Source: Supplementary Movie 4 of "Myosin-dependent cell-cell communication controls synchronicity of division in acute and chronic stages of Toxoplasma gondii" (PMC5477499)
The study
The authors study the myosin motors of this intracellular parasite and ask, among other things, whether parasites sharing one parasitophorous vacuole can exchange soluble material. They test this by photobleaching (FRAP).

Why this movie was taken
It repeats the FRAP test with a nuclear protein. Type I ΔKU80 tachyzoites (no myosin deleted), grown in human fibroblasts, transiently express GFP-SET8 (green), a nuclear, cell-cycle-regulated histone methylase. Two recordings are side by side, both labelled GFP-SET8. Red outlines (1) mark the bleached areas: apparently a whole group of nuclei on the left, one nucleus on the right. Other coloured outlines mark unbleached measured areas. Three images precede the bleach; later ones are 5 or 10 s apart (which is not stated). The last frame reads 20:00, probably min:s, although the caption says seconds; the first shows no clock. No scale bar is visible.

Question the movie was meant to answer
After bleaching, does GFP-SET8 fluorescence change in the bleached and unbleached areas, and over what time?

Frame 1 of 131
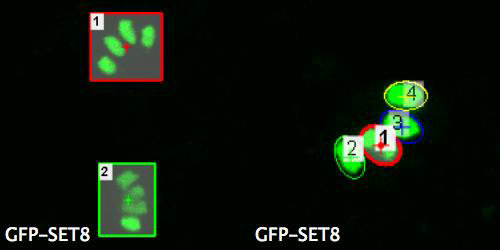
Toxoplasma tachyzoites live in a parasitophorous vacuole inside the fibroblast and multiply by endodyogeny, two daughters forming within each mother. From other work, sisters usually divide in near synchrony and stay joined at their basal ends through a residual body, which lets soluble proteins diffuse between them (PMC6372287). GFP-SET8 poses a stricter test than a cytosolic protein: to reach a sister nucleus, it would have to leave its own nucleus, cross any shared cytoplasm and be imported again. Chromatin binding could slow that, while new synthesis or import of unbleached cytoplasmic protein could restore signal without exchange between parasites.

The system is still in its pre-bleach state. Both groups in the left recording and the one on the right contain four fluorescent nuclei, probably each a vacuole of four parasites after two divisions. GFP-SET8 fills compact ovals, and on the right only a very faint haze surrounds them, a few percent of nuclear brightness. It may be a small cytoplasmic pool or out-of-focus nuclear light; connections and vacuole membranes are unlabelled. The four nuclei to be bleached on the left are similarly bright, whereas in the comparison group one outshines three sisters, through either unequal GFP-SET8 content or focus. On the right, the target nucleus still fluoresces among its three neighbours, though labels obscure its true brightness.

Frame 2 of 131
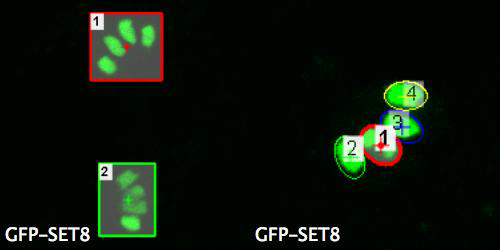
The parasites hold their GFP-SET8 steady over this interval: every nucleus in both recordings keeps its position, outline and approximate brightness, including the target nucleus on the right as far as its label lets it be seen. This is still the pre-bleach baseline, and it shows that imaging alone causes no obvious fading from one frame to the next, and that neither nuclear import nor loss of the protein shifts the signal visibly over one interval.

The brightness difference within the comparison group also persists, with one nucleus still outshining its three sisters. If those four parasites are connected, their nuclear pools are not visibly evening out on this timescale, though a steady difference could equally reflect focus, unequal chromatin binding or simply too short a wait. A stable picture like this cannot reveal exchange, because protein moving equally both ways would leave the brightness unchanged; only the bleach can expose it.

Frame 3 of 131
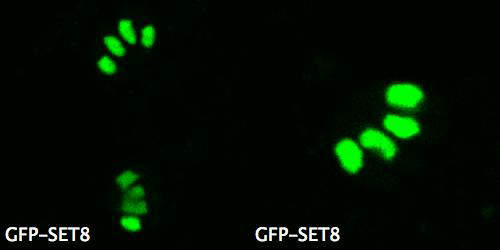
The parasites still hold GFP-SET8 in their nuclei, with no sign of bleaching. The baseline continues, and the apparent brightening on the left comes only from removal of the measurement overlays.

With its label gone, the target nucleus on the right proves to be well filled with GFP-SET8, nearly as bright as its three sisters, so all four parasites start with substantial pools. Their display is saturated over much of each nucleus, so differences between them could be hidden, and so could a later modest loss. The target is slimmer and curved, whereas its neighbours are more compact. This probably reflects its tilt or the focal plane; nuclei also bend as they enter two daughters during endodyogeny, but without a daughter marker that stage cannot be assigned.

The gaps between nuclei are nearly dark, with only a faint haze beside them on the right. Any cytoplasmic reserve able to refill a bleached nucleus therefore looks small. The comparison group keeps its one bright and three dimmer nuclei.

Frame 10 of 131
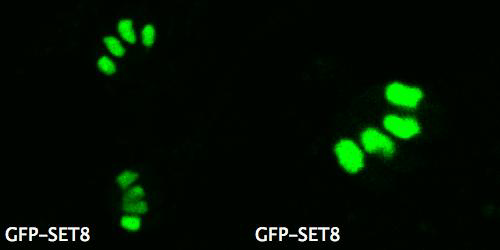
The parasites keep their GFP-SET8 in the nucleus, and no nucleus darkens as it would after a bleach. All four nuclei to be bleached on the left stay bright, as does the body of the target on the right. The baseline therefore spans all ten frames so far, with no detectable fading from imaging.

In the right vacuole, nuclear outlines are slowly changing. The target's tapered end shortens and fades over several frames, while the outermost nucleus beyond its neighbour gains a persistent notch in its upper edge. Probably the parasites are tilting slightly or the focal plane is drifting through curved nuclei. Early nuclear lobing during endodyogeny is possible, but cannot be assigned without a daughter marker. The fading is gradual and confined to one end, so it suggests part of the nucleus leaving focus rather than protein loss.

The comparison nuclei remain unequal, with no visible evening-out.

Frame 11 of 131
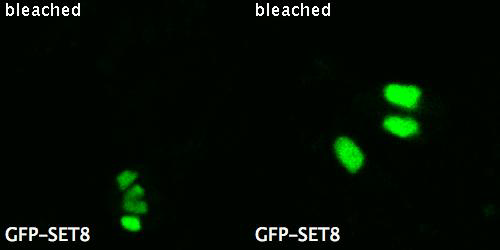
The laser has now destroyed the GFP fluorescence in the targeted nuclei, leaving SET8 and the nuclei themselves presumably in place but dark. All four nuclei in one left vacuole fall almost to background within one frame, while the comparison vacuole keeps its one bright and three dimmer nuclei. On the right, only the target goes dark.

The two recordings now pose different tests. The fully bleached group has no bright sister to draw on, so any recovery there would point to new synthesis, GFP maturation, a surviving cytoplasmic reserve or GFP that was only reversibly darkened. The single target still has three bright sisters as possible donors.

Both nuclei flanking the target dim in the same frame, most clearly the one at the near end of the group, which turns grainier throughout; the outermost sister dims least. Stray bleaching that weakens with distance is the likeliest cause, with mobile GFP-SET8 then evening out inside each nucleus. Loss of protein to the target during the bleach is possible, but the target shows no matching gain yet.

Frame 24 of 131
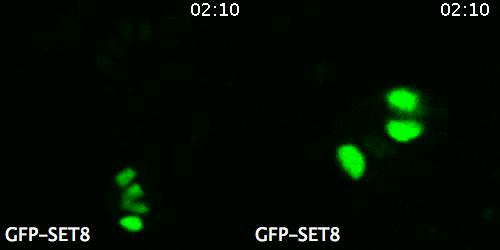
The single bleached nucleus on the right is regaining GFP-SET8: a very faint patch appears between its sisters by about 01:10 to 01:30 and climbs steadily to 02:10, when it reaches roughly a tenth of its displayed starting brightness. Import from bright sisters through a shared cytoplasm could produce this, as could newly matured GFP. The parasite's own cytoplasmic reserve is a weaker candidate, because the haze around the target is now fainter than beside its sisters, though part of that drop is the missing nuclear glow.

The fully bleached vacuole sets the comparison. Its nuclei reappear as very faint ovals from 00:10 to 00:20, at first as fast as the target, but slow within about a minute. Reversible GFP darkening, residual protein or local import could explain that early return. By 02:10 the target is about twice as bright as they are, so something more is supplying it.

The sisters show no clear progressive loss. The two beside the target brighten within 20 seconds of the bleach but only partly, so some stray bleaching was permanent, especially at the near end. The farthest sister blurs along one side, probably through tilt or focus drift. The comparison nuclei remain unequal.

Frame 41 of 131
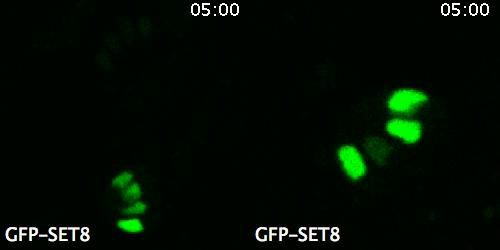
The single bleached parasite is slowly refilling its nucleus with GFP-SET8: the barely visible patch at 02:10 becomes a distinct, evenly filled oval by 05:00, though still far dimmer than its sisters. The protein fills it without an obvious bright edge, so it probably spreads within the nucleus faster than it arrives. Release from donor chromatin, nuclear export or re-import could set this pace of minutes.

The fully bleached vacuole gains little or nothing over the same time. This difference strengthens the case for supply from unbleached sisters and weakens reversible GFP darkening as the cause of the later rise. New synthesis remains possible if the right-hand parasites express more. The donors show no clear loss, but their near-saturated display could hide a small one.

The comparison nuclei remain unequal, so any exchange there is slow or opposed by different retention. The right-hand sisters change outline back and forth, which favours rocking or focus changes over the nuclear lobing of division.

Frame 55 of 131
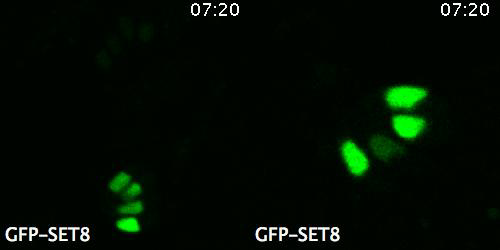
The single bleached parasite keeps accumulating GFP-SET8 at nearly the same pace: its nucleus gains roughly another 40% between 05:00 and 07:20, reaching about a quarter of its displayed starting brightness, still far below its sisters. The fully bleached vacuole hardly changes, at about 5% of its start, so the contrast that favours supply from unbleached sisters grows, without excluding stronger synthesis in the right-hand parasites.

A steady rise over seven minutes fits a slow but continuing supply. Most donor GFP-SET8 is probably held in the nucleus by chromatin binding or prompt re-import, leaving few molecules in the cytoplasm at any moment to cross a connection. The donors show no clear loss over this interval, though their saturated display would hide a small one.

The target intermittently shows a faint tapered end beside its inner neighbour. Because this comes and goes, and the nucleus was tapered before bleaching, it is probably nuclear tip moving through focus rather than a bridge carrying protein. The comparison nuclei remain unequal.

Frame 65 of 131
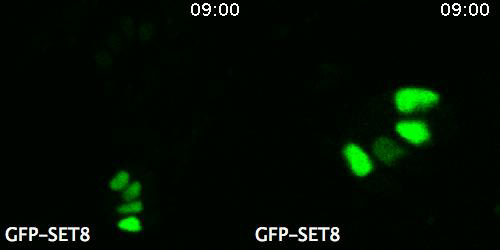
The single bleached parasite makes no clear further gain in nuclear GFP-SET8 between 07:20 and 09:00; its nucleus flickers around the same dim level, far below its sisters. Either protein now arrives too slowly to show over 100 seconds, or the exchangeable fraction is limited. One probable brake is that bleached SET8 still occupies the target's chromatin, so glowing molecules must replace dark ones as these leave. The fully bleached vacuole stays faint and flat, and the donors show no measurable loss.

The outermost sister's nucleus becomes compact near 08:10, then shows a deep notch and a long arm by 08:40 to 09:00, while the right-hand group shifts slightly. Such reversals again favour parasites rocking through focus over division. The target's tapered end, which I called intermittent, is now visible in most frames; it remains continuous with the nuclear oval, so it is probably part of the nucleus, not a bridge to its sister.

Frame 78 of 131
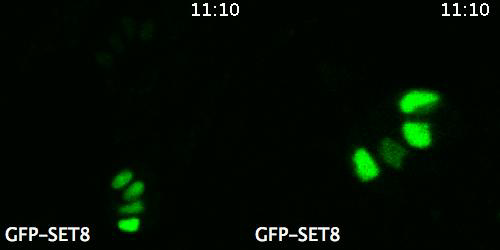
The single bleached parasite is still gaining nuclear GFP-SET8, but at about half its early rate: its evenly filled nucleus brightens by roughly a tenth between 09:00 and 11:10, to nearly a third of its displayed starting level. The pause before 09:00 was therefore probably brief or hidden in noise. A slowing rise is expected as the difference between donor and target narrows, or as the readily released donor protein is used up. The fully bleached vacuole remains faint and flat.

The donors now begin to look dimmer. All three lose some of their saturated area over this interval, the outermost most. Export to the target would produce this, but so would fading under imaging or nuclei turning out of focus, and saturation prevents a reliable balance.

The target's tapered end disappears by 10:00, leaving a rounded nucleus, and by 10:30 to 11:10 a corner points away from the inner neighbour instead. That change of direction further weakens any reading of the taper as a bridge. The right-hand nuclei also shift together while the sisters keep changing outline, which fits parasites rocking or turning inside the vacuole. The comparison nuclei remain unequal.

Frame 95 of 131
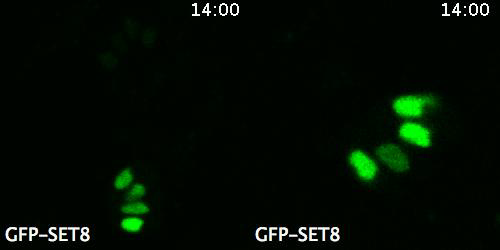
The single bleached parasite continues its slow gain of GFP-SET8. Its nucleus brightens by about another tenth between 11:10 and 14:00, to roughly a third of its displayed starting level. Most of the visible jump at 13:20 to 14:00 is a broadening of the nuclear outline, probably from turning; the centre of the nucleus rises more gently. It remains far below its sisters, which fits slow supply. The fully bleached vacuole stays faint and flat, so new synthesis there adds nothing visible even after 14 minutes.

The outermost sister's nucleus keeps a curved arm through most of this interval, hooked most strongly near 12:10, before its tip blurs by 14:00. That persistence resembles the bent nucleus of endodyogeny, but no sister shows a matching shape, and the inner neighbour flattens abruptly at 13:30, so turning parasites remain likelier. The outermost and near-end donors look somewhat smaller and dimmer than at 09:00 to 11:10, the inner one little changed. Such uneven loss fits focus at least in part, though protein leaving for the target could contribute. The comparison nuclei remain unequal.

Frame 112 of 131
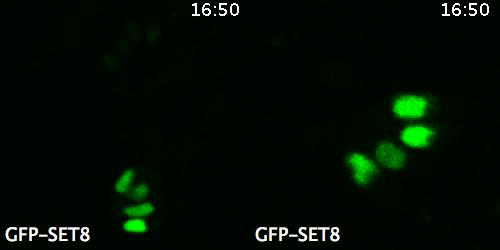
The single bleached parasite clearly gains more GFP-SET8. After a slight dip near 14:30 its nucleus brightens by about a fifth from 14:00 to 16:50, to roughly 40% of its displayed starting level, and rounds up without enlarging. Turning may place a thicker part in focus and exaggerate the pace, but the gain extends the rise of the preceding minutes. The fully bleached vacuole remains faint and flat, so this slow recovery still occurs only where bright sisters remain.

The outermost sister's arm fades at 14:30, returns at 15:00, then shortens until the nucleus is compact at 16:50. Such a reversal weakens the endodyogeny reading and favours parasites turning.

The target's neighbour at the near end of the group tapers, notches and becomes wedge-shaped, and looks dimmer at 16:50. Loss to the target is possible, but this late dimming accompanies a shape change without a matching jump in the target, so focus is likelier. In the comparison vacuole the nuclei remain unequal: one of the dimmer three fades while its neighbour next to the brightest nucleus brightens, probably as they turn.

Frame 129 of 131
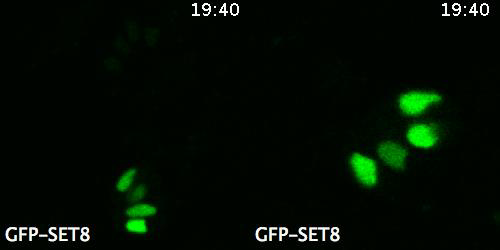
The single bleached parasite is still refilling slowly: its nucleus broadens briefly at 17:20 and, through frame-to-frame flicker, gains roughly another tenth in GFP-SET8 from 16:50 to 19:40. It now stands at nearly half its displayed starting brightness, which is an upper limit on recovery because that start was saturated. A continuing, decelerating supply fits better than a small exchangeable pool that has run out. Most donor protein at any moment probably stays in its own nuclei, held by chromatin or re-import.

The near-end neighbour dims further to about 18:00, then is bright again from 18:20. That recovery argues against its dip being loss to the target and supports focus. The outermost sister regrows its notch and arm, again fitting turning rather than steady progress through division. Even so, all three donors now cover less area and saturate far less than soon after the bleach, so some lasting loss is likely, from export, imaging or focus.

The fully bleached vacuole remains barely visible after almost 20 minutes, so partial recovery occurs only beside unbleached sisters. This supports exchange, without excluding stronger synthesis on the right. In the comparison vacuole, the dimmest nucleus fades further, probably leaving focus, with no evening-out.

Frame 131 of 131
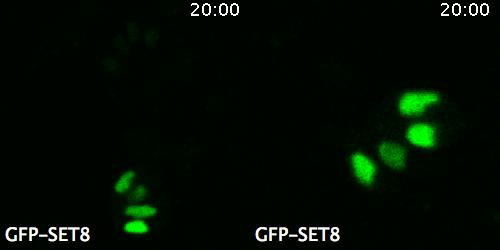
The parasites do not visibly redistribute GFP-SET8 over these last 20 seconds. The single bleached nucleus stays dim, evenly filled and far below its sisters, and the small outline changes in its neighbours are no larger than their earlier rocking.

The movie therefore ends with the refill incomplete. The target has regained at most about 45% of its starting signal, half of that by about 06:00 and the rest more slowly, whereas the fully bleached vacuole stopped near 5%. The simplest reading is that GFP-SET8 slowly leaves unbleached nuclei, crosses a shared cytoplasm and is imported by the sister, with chromatin binding or re-import probably keeping most of it at home. The donors have dimmed since the bleach, roughly by as much as the target gained, but saturation, focus and possible fading make that match only suggestive. The two tests also used different vacuoles, so stronger synthesis on the right remains possible, and the connection itself is unlabelled. The comparison nuclei remain unequal, so any exchange does not equalise them within 20 minutes.

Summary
Toxoplasma sisters stay connected through a residual body after division, so soluble protein can diffuse between them (PMC6372287). GFP-SET8 sits almost entirely in their nuclei, with at most a very faint cytoplasmic haze. To reach a sister nucleus, it probably must unbind chromatin, leave its nucleus, cross shared cytoplasm and be imported. Before the bleach, all nuclei held their signal for ten frames. At frame 11, all four nuclei in one left vacuole and one of four on the right went dark. The single target was faintly visible by about 01:30 and a distinct oval by 05:00. It then kept brightening to the end, at about half its early rate after 07:20: roughly 10% of its displayed start at 02:10, 20% at 05:00, 27% at 07:20, 35% at 14:00 and 45% at 20:00. These are upper limits, because the start was saturated. The fully bleached vacuole returned to about 5%, mostly within two minutes, then stayed flat, so synthesis, GFP maturation or reversible darkening restored little there. Sustained refilling therefore occurred only beside unbleached sisters, probably through slow exchange.

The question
The movie answers partly. Bleached areas: the single target recovers incompletely, reaching half its final level at about 06:00 and still rising slowly at 20 minutes (frames 24, 41, 55, 95 and 131), whereas the wholly bleached group gains almost nothing after its faint early return. Unbleached areas: the two sisters beside the target dim at the bleach and only partly recover, which suggests stray bleaching. From about 09:00 all three sisters show less saturation and less area, an overall loss comparable to the target's gain. Saturation, turning, focus and possible imaging fade prevent a firm balance. The separate comparison vacuole shows no common decline. The contrast between full and single bleach supports supply from sisters. It does not show the route, and the tests use different vacuoles, so stronger synthesis on the right remains possible. Unsaturated intensity traces and replicates are needed.

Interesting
First, the target refills over many minutes yet looks evenly filled. In the paper's recording of a YFP-labelled parasite without a nuclear tag (Supplementary Movie 1), a bleached parasite regains half its final signal within about 30 seconds while its sisters visibly dim, and a wholly bleached vacuole stays dark. GFP-SET8 is roughly ten times slower, so chromatin release, export or import, rather than the connection itself, probably limits exchange. I am moderately confident. Half-nucleus bleaching, a chromatin-binding mutant and an inert nuclear GFP would separate these steps.

Second, the comparison nuclei remain unequal and change independently: of the dimmer three, one ends brighter than before the bleach, one dips and returns, and one fades. Their outlines also change, so turning or focus is likelier than sharing, which should bring them together. Confidence is moderate. Z-stacks with a DNA marker and cell-cycle marker would test it.

Third, the right-hand nuclei shift together while outlines change back and forth, including the outermost sister's notch and arm. Parasites probably rock while tethered or packed in their vacuole; nuclear bending in division is less likely. I am moderately confident in rocking. Three-dimensional imaging with IMC1 or IMC3 to show daughters, plus a residual-body marker, would distinguish them.

